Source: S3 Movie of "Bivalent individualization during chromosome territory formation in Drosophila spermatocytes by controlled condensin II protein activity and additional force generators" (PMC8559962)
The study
The authors use live imaging of Drosophila melanogaster spermatocytes to examine how chromosomes are arranged in the nucleus before meiosis and how they are then segregated, comparing normal males with males mutant for the condensin II proteins Cap-D3 and Cap-H2.

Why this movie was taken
It is the control (+/+) reference for the mutant movies, with no drug or mutation. A spermatocyte in a cyst released from a dissected testis is filmed through the first meiotic division (M I). Green is Cenp-A/Cid-EGFP, marking centromeres; magenta is His2Av-mRFP, marking chromatin, with weak diffuse signal throughout the nucleus. Single panel, maximum intensity projection of 46 spinning disc confocal planes 0.5 µm apart, one stack every 45 s, at 25°C. The clock (min:sec) runs from 0:00 to 60:00, zero being the movie start. Magenta display was adjusted over time, so its brightness is not quantitative. The scale bar reads 30 µm in the first frame but 3 µm in the last; 3 µm matches the published figure.

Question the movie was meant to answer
How do chromatin and centromeres change in number, position and movement during the first meiotic division of a normal spermatocyte?

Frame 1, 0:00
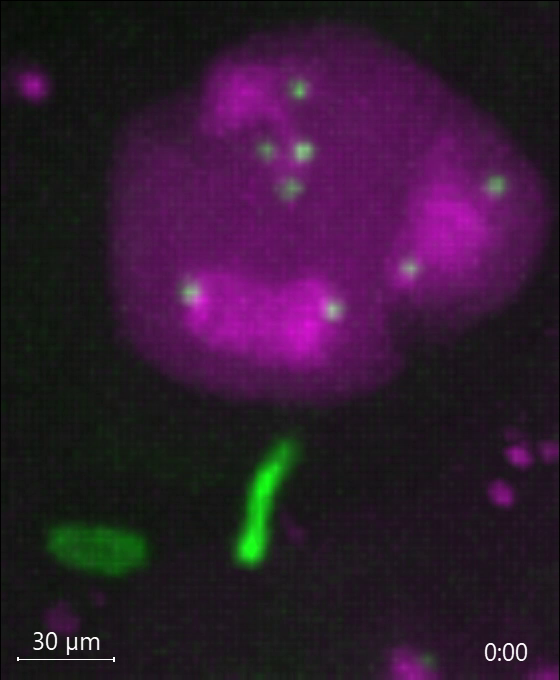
This primary spermatocyte is still in prophase I, probably late, with three chromatin territories in an apparently intact nucleus. The weak, diffuse His2Av signal stops sharply at the nuclear edge, and the chromatin masses remain soft-edged, so condensation is incomplete. With the 3 µm scale, the nucleus is roughly 13 µm across.

From other work, fly males pair homologs without crossovers or a synaptonemal complex. Dedicated conjunction proteins hold autosomal bivalents together, and X and Y pair mainly through rDNA. Condensin II helps resolve bivalents into separate territories. In meiosis I, sister centromeres normally stay together and face one pole, while homologous centromeres face opposite poles. This control shows how normal territories become condensed, oriented and segregated bivalents, for comparison with Cap-D3 and Cap-H2 mutants.

Eight Cenp-A spots are countable, matching eight chromosomes with sister centromeres unresolved and homologous centromeres apart. Two territories carry two separated centromeres each, as expected for the chromosome 2 and 3 bivalents. The other four lie in or near the third mass, which is probably XY with the small fourth chromosomes close by. The bright rods outside the nucleus are far too large to be centromeres; their identity is unclear.

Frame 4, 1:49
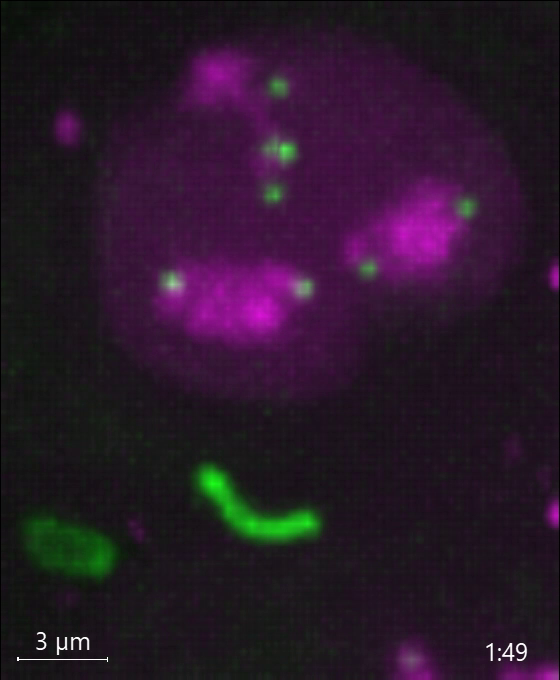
The spermatocyte has begun nuclear envelope breakdown. Diffuse nucleoplasmic His2Av loses about half its contrast over the cytoplasm, while chromatin stays as bright and the cytoplasm does not change, so a display adjustment cannot explain the loss. In other fly spermatocytes, the sudden loss of this signal marks breakdown at meiosis I (PMC5957430). What remains is still confined to the nucleus with a softer boundary, so the barrier is leaking rather than gone. The two large autosomal territories become more compact and sharply defined, as expected if His2Av-marked chromatin is condensing.

The autosomal bivalents keep their homologous Cenp-A spots at opposite ends, with nearly unchanged spacing. Their small shifts therefore look more like movement or turning of whole territories than homolog separation or clear spindle pulling. The four centromeres near the presumed XY mass rearrange more: two now lie almost side by side, consistent with loosely tethered chromosomes, although projection could bring them together. The bright rod bends and turns outside the nucleus without engaging the chromosomes.

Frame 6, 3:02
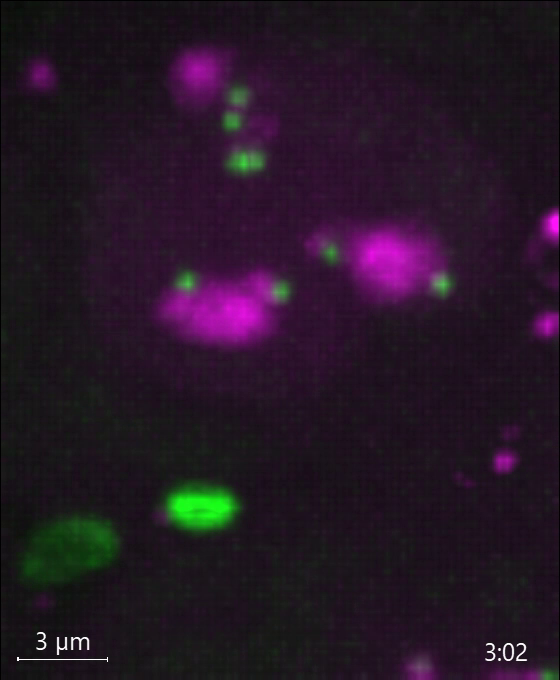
Nuclear envelope breakdown advances: diffuse His2Av fades steadily to a faint halo while chromatin stays bright. The halo keeps the outline of the old nucleus, so the barrier is open but not removed. In other work on fly spermatocytes, the envelope opens near the poles and persists along its sides through meiosis I (PMC5957430).

Condensation continues: the autosomal bivalents are denser and smoother, and the presumed XY mass has rounded up. One autosomal bivalent swings by roughly 45° with its centromeres still about 3.8 µm apart; the other's centromeres draw in from about 4.5 to 3.1 µm, through compaction or tilting in depth. Spindle pulling is an unlikely cause so soon, because in other spermatocytes microtubules stay out of the nuclear interior for several minutes after breakdown (PMC5957430). Condensation and whole-nucleus movement are likelier.

All eight Cenp-A spots remain countable. The XY/fourth group reshuffles into two spots beside the XY mass and a close pair farther off, still too mobile to assign.

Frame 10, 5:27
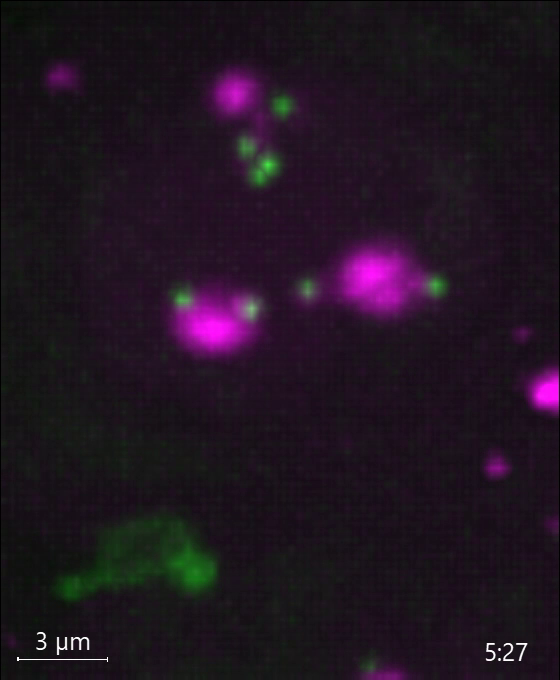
The spermatocyte is now in early prometaphase I, with its bivalents drifting and turning but not yet jumping. One bivalent swings by about 15°, and its Cenp-A spots move apart only slightly, from about 3.9 to 4.2 µm. One centromere sits about a micrometre outside the main chromatin with its own small patch of His2Av. It was already near that edge before the barrier failed, and the gap has grown mostly as the main mass condensed away from it, so this is weak evidence for microtubule pulling.

The other bivalent holds its centromeres about 3 µm apart, then they draw in to roughly 2.3 µm at the end of the interval while the chromatin shortens. Such a quick change looks more like turning in depth than condensation alone. Both centromeres lie on the same face in projection, which the same turn would explain. In other spermatocytes kinetochores keep their relative positions for about five minutes after breakdown (PMC5957430), so pole attachment is not needed here.

The compact XY mass has one Cenp-A spot beside it and three clustered farther off, joined by faint His2Av. Diffuse His2Av fades further, supporting barrier loss.

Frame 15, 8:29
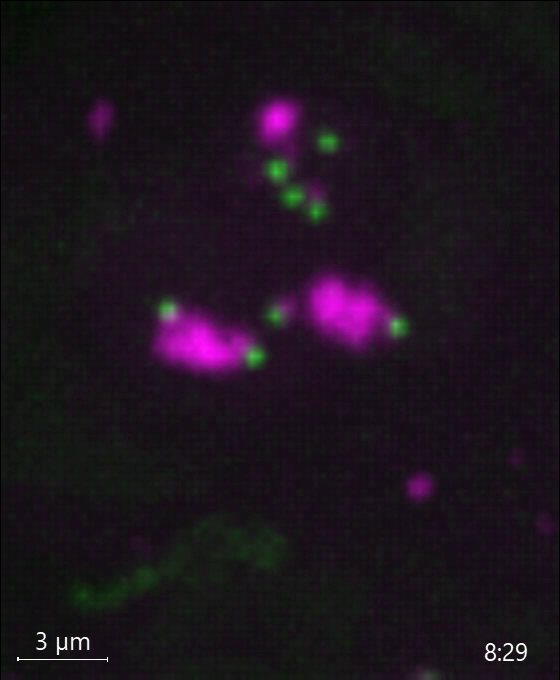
Prometaphase I continues without abrupt kinetochore jumps on the autosomes. The bivalent that had drawn in its centromeres now lengthens: its Cenp-A spots sit only 2.0 to 2.5 µm apart for most of the interval while it turns, then reach 3.2 µm at the end. The chromatin stretches with them, narrowing into a tip behind one centromere. Untilting from depth is the simplest explanation, since the change reverses the earlier foreshortening; first pulling on that kinetochore is possible but not shown.

The other bivalent keeps its centromeres about 4 µm apart while its axis rocks by some 15°. Its inner centromere still lies outside the main chromatin, with a little His2Av beside it.

The XY/fourth centromeres overlap, then spread into four distinct spots, moving more than the autosomal ones. The two nearer the XY mass separate from about 1.3 to 2.0 µm and are probably X and Y; the farther pair, beside faint His2Av, may be the fourths. All three chromosome groups remain scattered, with no metaphase alignment.

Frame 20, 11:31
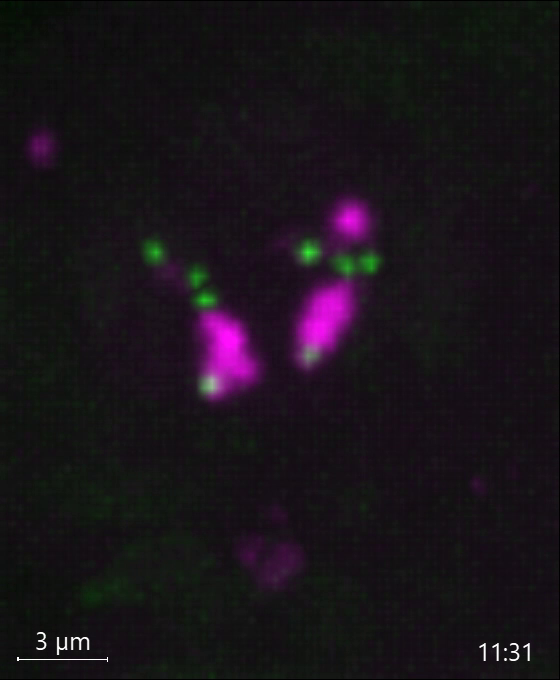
Prometaphase I becomes suddenly dynamic: kinetochores begin to jump, as expected when the spindle first captures them. Movements stay gentle until about 10:18, some eight minutes after His2Av began to leak. In other spermatocytes such jumps begin about five minutes after breakdown and require working kinetochores (PMC5957430). One autosomal bivalent then swings by roughly 65°, and the other turns by about 80° in the last step of the interval. They end side by side and roughly parallel. Each keeps its centromeres at opposite ends, as bi-orientation requires, but spacing is about 2.8 µm in one and 3.2 to 3.7 µm in the other, whose outlying centromere is back against its chromatin. Stable tension is therefore not evident, although tilting could hide some length.

Two centromeres leave the XY group and travel 3 to 4 µm between successive stacks, 45 s apart, which suggests microtubule transport. They then spread to 1.6 µm with faint His2Av between them, strengthening their identification as the fourth bivalent. The XY mass approaches the autosomes, with its centromeres still on one side, so the chromosomes are gathering but not yet aligned.

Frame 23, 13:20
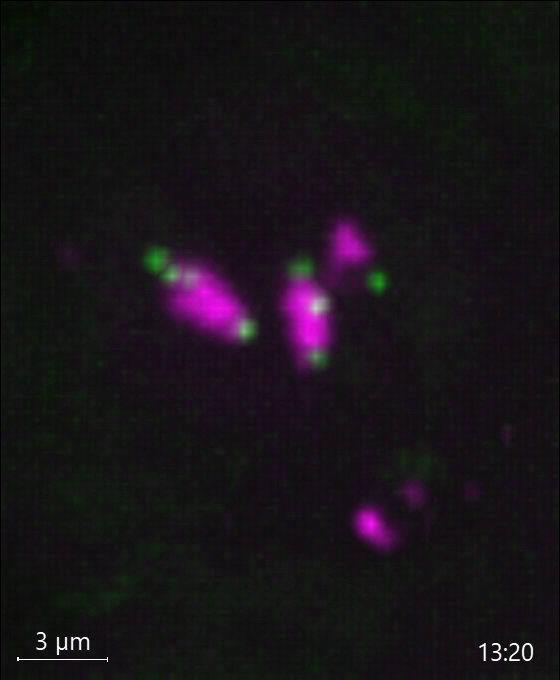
Prometaphase I continues, with the spindle probably still testing attachments: the bivalents keep turning, without settling on a shared axis or gaining tension. The chromosome 2 or 3 bivalent nearest the fourths turns little at first, then swings by about 35 to 40° toward them after 12:08, within a single interval between stacks. One of its centromeres lands in a row of three Cenp-A spots, which are hard to assign but probably include both fourths, now only about 0.7 µm apart. The fourth pair's earlier spread to 1.6 µm therefore was not lasting bi-orientation, unless the pair has tilted in depth. The other autosomal bivalent turns by roughly 30 to 35°. Centromere spacing stays near 2.5 to 3 µm in both.

The XY mass itself is probably the X arm: in other fly spermatocytes Y carries very little His2Av, and X carries it mainly far from its centromere (PMC5957430). The mass turns from round to triangular, one centromere stays on its outer side, and faint His2Av reaches toward the brightest of three Cenp-A spots over the neighbouring autosome, about 2.2 µm away. That may be Y, whose Cenp-A is reported to be the brightest, though overlap in projection remains possible. Opposing pull cannot be read from this shape.

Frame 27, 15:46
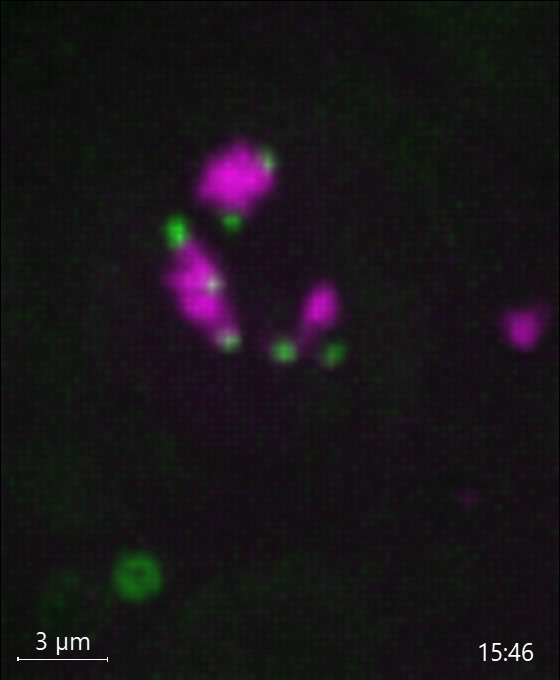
Prometaphase I remains unsettled: the autosomal bivalent beside XY breaks away from it, probably pulled toward one spindle pole. After 13:56 its chromatin travels nearly 5 µm in about two minutes, and at 15:09 its leading centromere sits ahead of the chromatin, as kinetochore-led transport predicts. Its centromeres spread to about 3.3 µm, then close to 2.3 µm as the bivalent swings by roughly 45° and its chromatin rounds up. Turning in depth would explain this quick foreshortening, so stable bi-orientation is not established.

XY shifts the other way. Once the neighbour leaves, two Cenp-A spots, probably X and Y, lie on the same side of the mass, steadily about 1.6 µm apart, with faint His2Av reaching toward the brighter one. If the mass is the X arm, this is simply where both centromeres belong, so it does not mean both face one pole.

The other autosome turns by about 25°. Two of its four associated spots merge at one end while another lies midway, so the fourths' orientation remains unclear.

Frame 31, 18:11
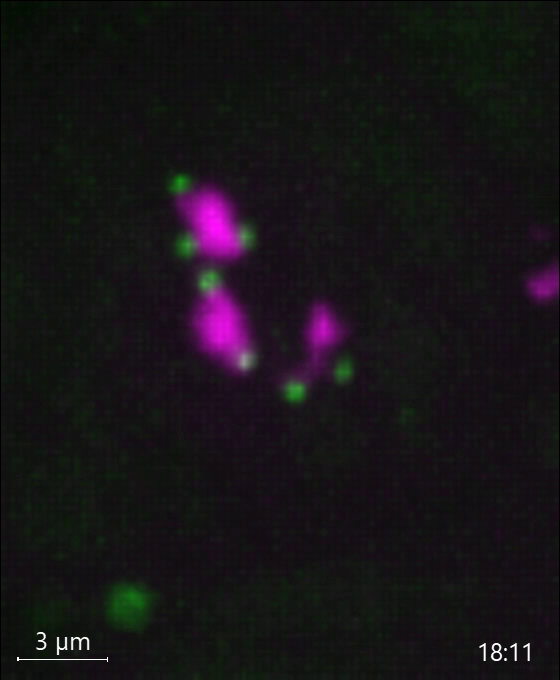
Prometaphase I continues, and the most mobile autosomal bivalent turns again, probably as microtubules keep testing its kinetochores. If I follow its centromeres correctly, its axis swings by roughly 50° by 16:58 and another 40° by 17:35, then nearly stops. Its centromere spacing grows from about 2.3 to 2.8 µm and its rounded chromatin elongates, so untilting, opposing pull, or both may be acting.

The fourth bivalent may be trying bi-orientation again. The merged Cenp-A pair splits to about 1.2 µm by 16:58 and reaches 1.4 µm, one spot now beside the mobile autosome and the other merging with a centromere of the second autosome. That centromere was probably the one lying midway earlier; it ends at the chromatin tip, about 2.8 µm from its partner.

The X and Y centromeres stay about 1.6 µm apart, and the line between them lies across the long axis of the nearest autosome, so XY is not yet oriented with it. Faint His2Av extends from the X arm toward the brighter, presumed Y, centromere. The autosomes now lie end to end rather than side by side, so there is no metaphase plate.

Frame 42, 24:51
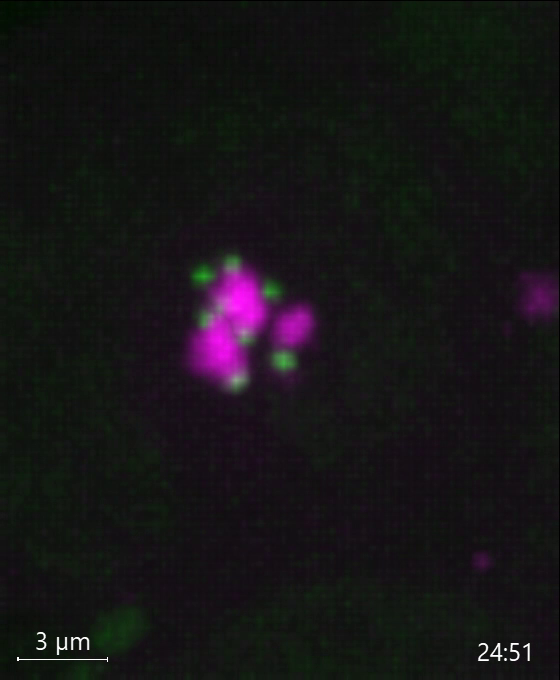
The spermatocyte moves from late prometaphase toward metaphase I: its bivalents gather and, for the first time, point along roughly one axis, presumably the spindle's.

XY comes into line last. At 18:47 the X and Y centromeres still lie across this axis, about 1.7 µm apart. By 20:00 one has swung around the flank of the X arm, and by 23:38 the two lie along the axis, 2.7 µm apart. Capture of one kinetochore by the opposite pole would explain this, and the later closing to about 2.4 µm may be turning or fluctuating tension. From the first jumps to this point takes about 13 minutes; in other fly spermatocytes this phase averages about ten (PMC5957430).

The autosomes first close along the shared axis, overlapping by 20:36, then XY moves in beside them. Their centres end about 2 µm apart instead of 3.5, with little reorientation, as balanced pulling from both poles predicts. Spacing stays modest, about 2.5 and 2.2 µm. The fourths probably remain 1.2 to 1.5 µm apart on the same axis, though one overlaps an autosomal centromere. The bivalents are still staggered, so the plate is incomplete.

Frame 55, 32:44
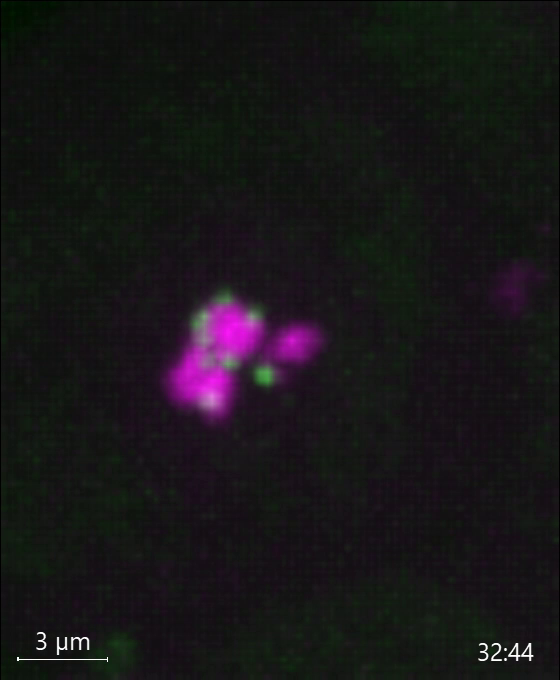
The spermatocyte now appears to be in metaphase I, with its bivalents holding a common orientation for nearly eight minutes. No bivalent visibly flips or escapes, unlike in prometaphase, so attachments have probably stabilised, and no homologs separate. In other work, removing the spindle checkpoint from these cells advances anaphase by about ten minutes (PMC5957430); whether it acts here is not shown.

The autosomes still shift along the axis: they slide together until they largely overlap at 29:06, then are staggered again by 30:18, ending about 2 µm apart. I called this stagger an incomplete plate, but it may instead be oscillation around the equator. Centromere spacing does not rise (about 2.2 µm in the autosome nearer XY), so persistence supports bi-orientation better than stretch does.

The X arm swings sideways, its centre ending about 1.2 µm from the X and Y centromeres, which remain aligned and about 2 µm apart. This is expected if kinetochores hold the axis while an arm that takes no part in pairing hangs outward. The leading presumed fourth centromere protrudes through 29:06, then retreats beside autosomal chromatin, perhaps as pulling eases.

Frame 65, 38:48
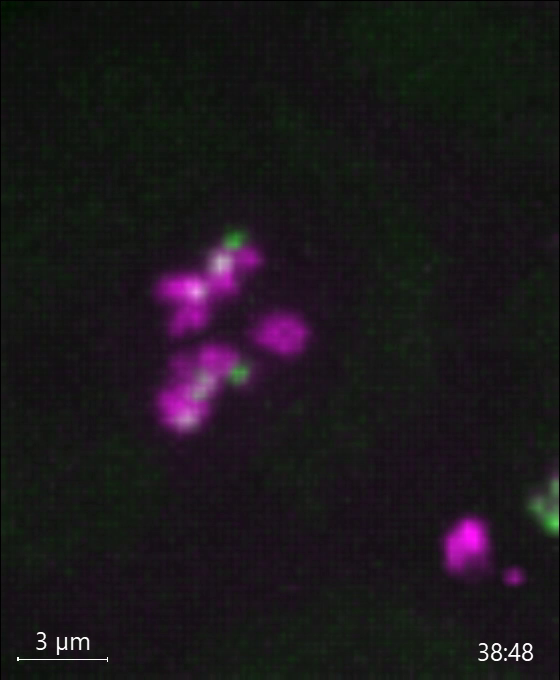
The spermatocyte enters anaphase I: the link between homologs gives way and spindle pulling carries their centromeres to opposite poles. The metaphase arrangement changes little through 35:46. The X and Y centromeres, still about 2.0 µm apart, then spread to 2.4 µm by 36:58, 3.1 by 37:35 and 4.3 by 38:48, moving apart at roughly 1 to 1.6 µm/min. This sustained, all-bivalent separation is unlike the reversible stretching of prometaphase. In other work, separase cleaves the conjunction protein UNO at this step (PMC7529252); neither is visible here.

At 37:35 eight Cenp-A spots are resolved, four in each half, so the centromeres segregate 4:4. By 38:48 the autosomes form two chromatin groups with a gap between them. Their Cenp-A spots lead and chromatin trails toward the equator, as expected for arms dragged behind kinetochores; sister centromeres do not visibly split.

The round mass assigned to the X arm lags between the groups, 2 to 3.5 µm from the sex-chromosome centromeres. Since X carries most His2Av far from its centromere (PMC5957430), a trailing arm explains this without unresolved pairing. The brighter sex centromere, presumed Y, has almost no chromatin signal beside it and heads for the opposite pole.

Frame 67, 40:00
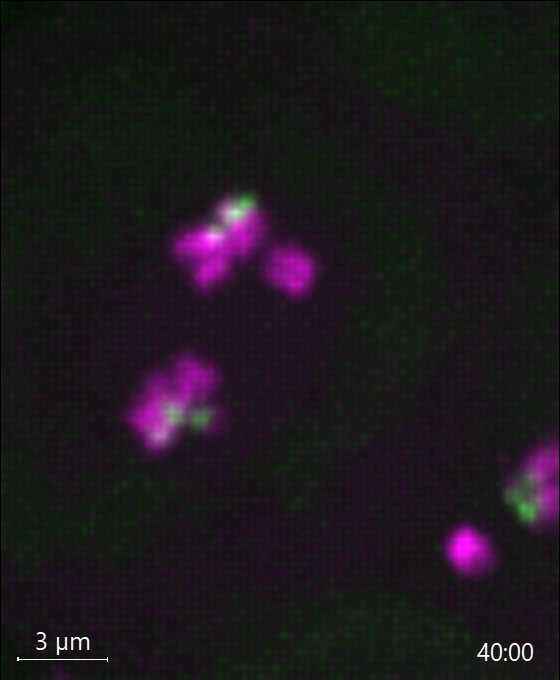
Anaphase I accelerates: with their links released, the homologs are carried apart as two distinct sets. The outer Cenp-A pair, probably X and Y, spreads from about 4.3 to 5.6 and then 7.3 µm over two successive 45 s steps, so the rate rises from roughly 1.7 to 2.3 µm/min. The autosomal centromeres keep pace, reaching about 7 µm. Within each set the resolved spots also draw together, from just over 2 to about 1.5 µm, as expected if kinetochores converge on a pole. Chromatin still trails in lobes, with no visible bridge. Spindle poles are unlabelled, so kinetochore shortening and spindle elongation cannot be separated.

The lagging round mass follows one set without visibly splitting, ending about 2.7 µm from that set's outer centromere and 5.7 µm from the opposite one. Unresolved XY pairing is therefore unlikely; this is best read as the X arm trailing its centromere, which is the dimmer of the two sex-chromosome spots and leads the same set.

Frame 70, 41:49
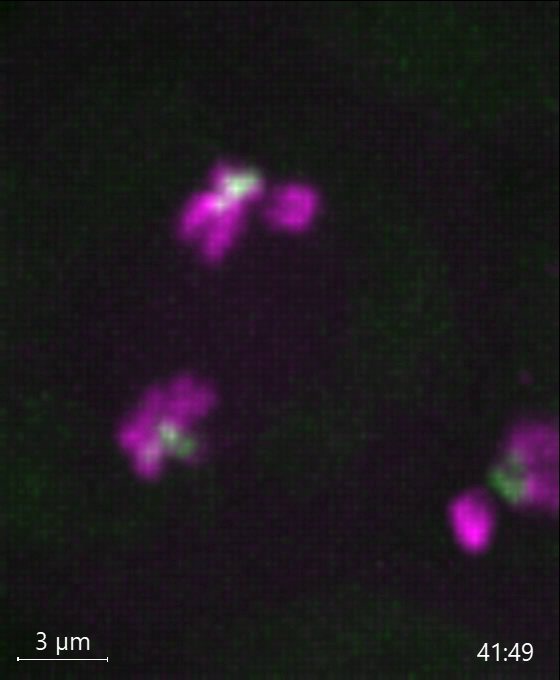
Anaphase I continues but slows, as expected when chromosome sets approach the spindle poles. The outermost centromeres spread from about 7.3 to 9 µm, averaging roughly 1.2 µm/min against about 2.3 just before, and the chromatin-free gap widens from about 2 to 3.5 µm with no visible bridge. Within each set the Cenp-A spots draw in from about 1.5 to 1.1 µm and partly merge, so kinetochores probably keep converging on a pole. In one set the autosomal chromatin trails as a V, consistent with arms dragged behind centromeres.

The presumed X arm now catches up: it travels about 2 µm poleward while its set's leading centromere advances well under 1 µm, closing the distance between them from about 2.7 to 1.8 µm. It stays in one piece and briefly elongates. This strengthens the view that it is delayed but still connected to its centromere, although no link is visible.

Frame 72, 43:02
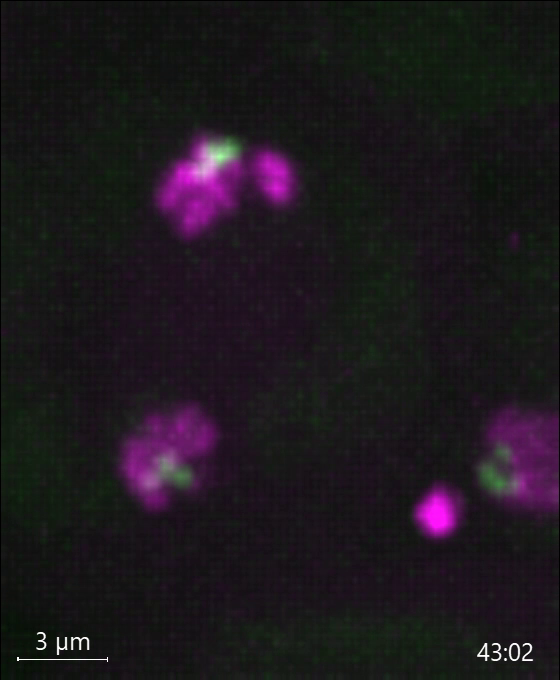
Late anaphase I continues, and the two homolog sets are now moving apart as whole units. The outermost centromeres separate steadily from about 9 to nearly 11 µm, roughly 1.3 µm/min, much the same pace as in the previous interval. The chromatin-free gap widens by a similar 2 µm, to about 5.5 µm, with no visible bridge, while the spots within each set stay tightly clustered. This pattern fits spindle elongation driving the poles apart, probably more than kinetochore shortening, but unlabelled poles leave that unproven.

The chromatin stops looking dragged. The V of trailing autosomal arms closes into one broader mass, and the opposite set becomes rounder, as if the chromosomes are beginning to gather toward telophase.

The presumed X arm no longer lags. It travels about 1.2 µm in step with its set's centromeres, staying nearly 2 µm to their side, and turns its long axis closer to the spindle's. That supports common transport with its set, although a dark gap still separates it from the autosomes.

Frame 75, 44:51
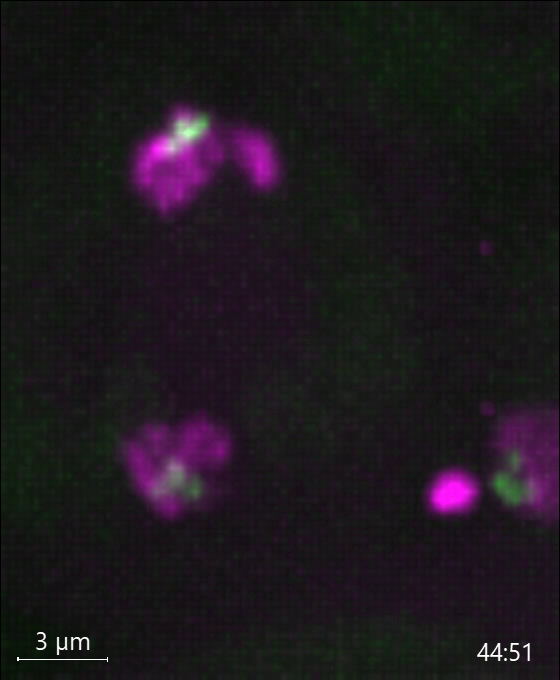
Late anaphase I continues but slows, as expected when spindle elongation nears its limit. The outermost Cenp-A signals separate from about 10.6 to 11.7 µm, averaging roughly 0.7 µm/min against 1.3 before, and most of the gain comes early. The chromatin-free gap widens to about 6.5 µm with no bridge. In each set the centromeres remain clustered toward the pole, so attachments are apparently holding.

The presumed X arm stays with its set but changes shape: its chromatin lengthens from about 2 to 2.8 µm and curves, with faint His2Av reaching from its poleward end toward the autosomes and centromeres. The dark gap partly fills, which is the best hint so far that the mass is an arm trailing from one of these clustered centromeres, though overlap in projection could mimic the link.

In the opposite set, the chromatin opens into two lobes facing the equator with Cenp-A near their junction. The arms still appear dragged, so my suggestion of gathering toward telophase was premature there.

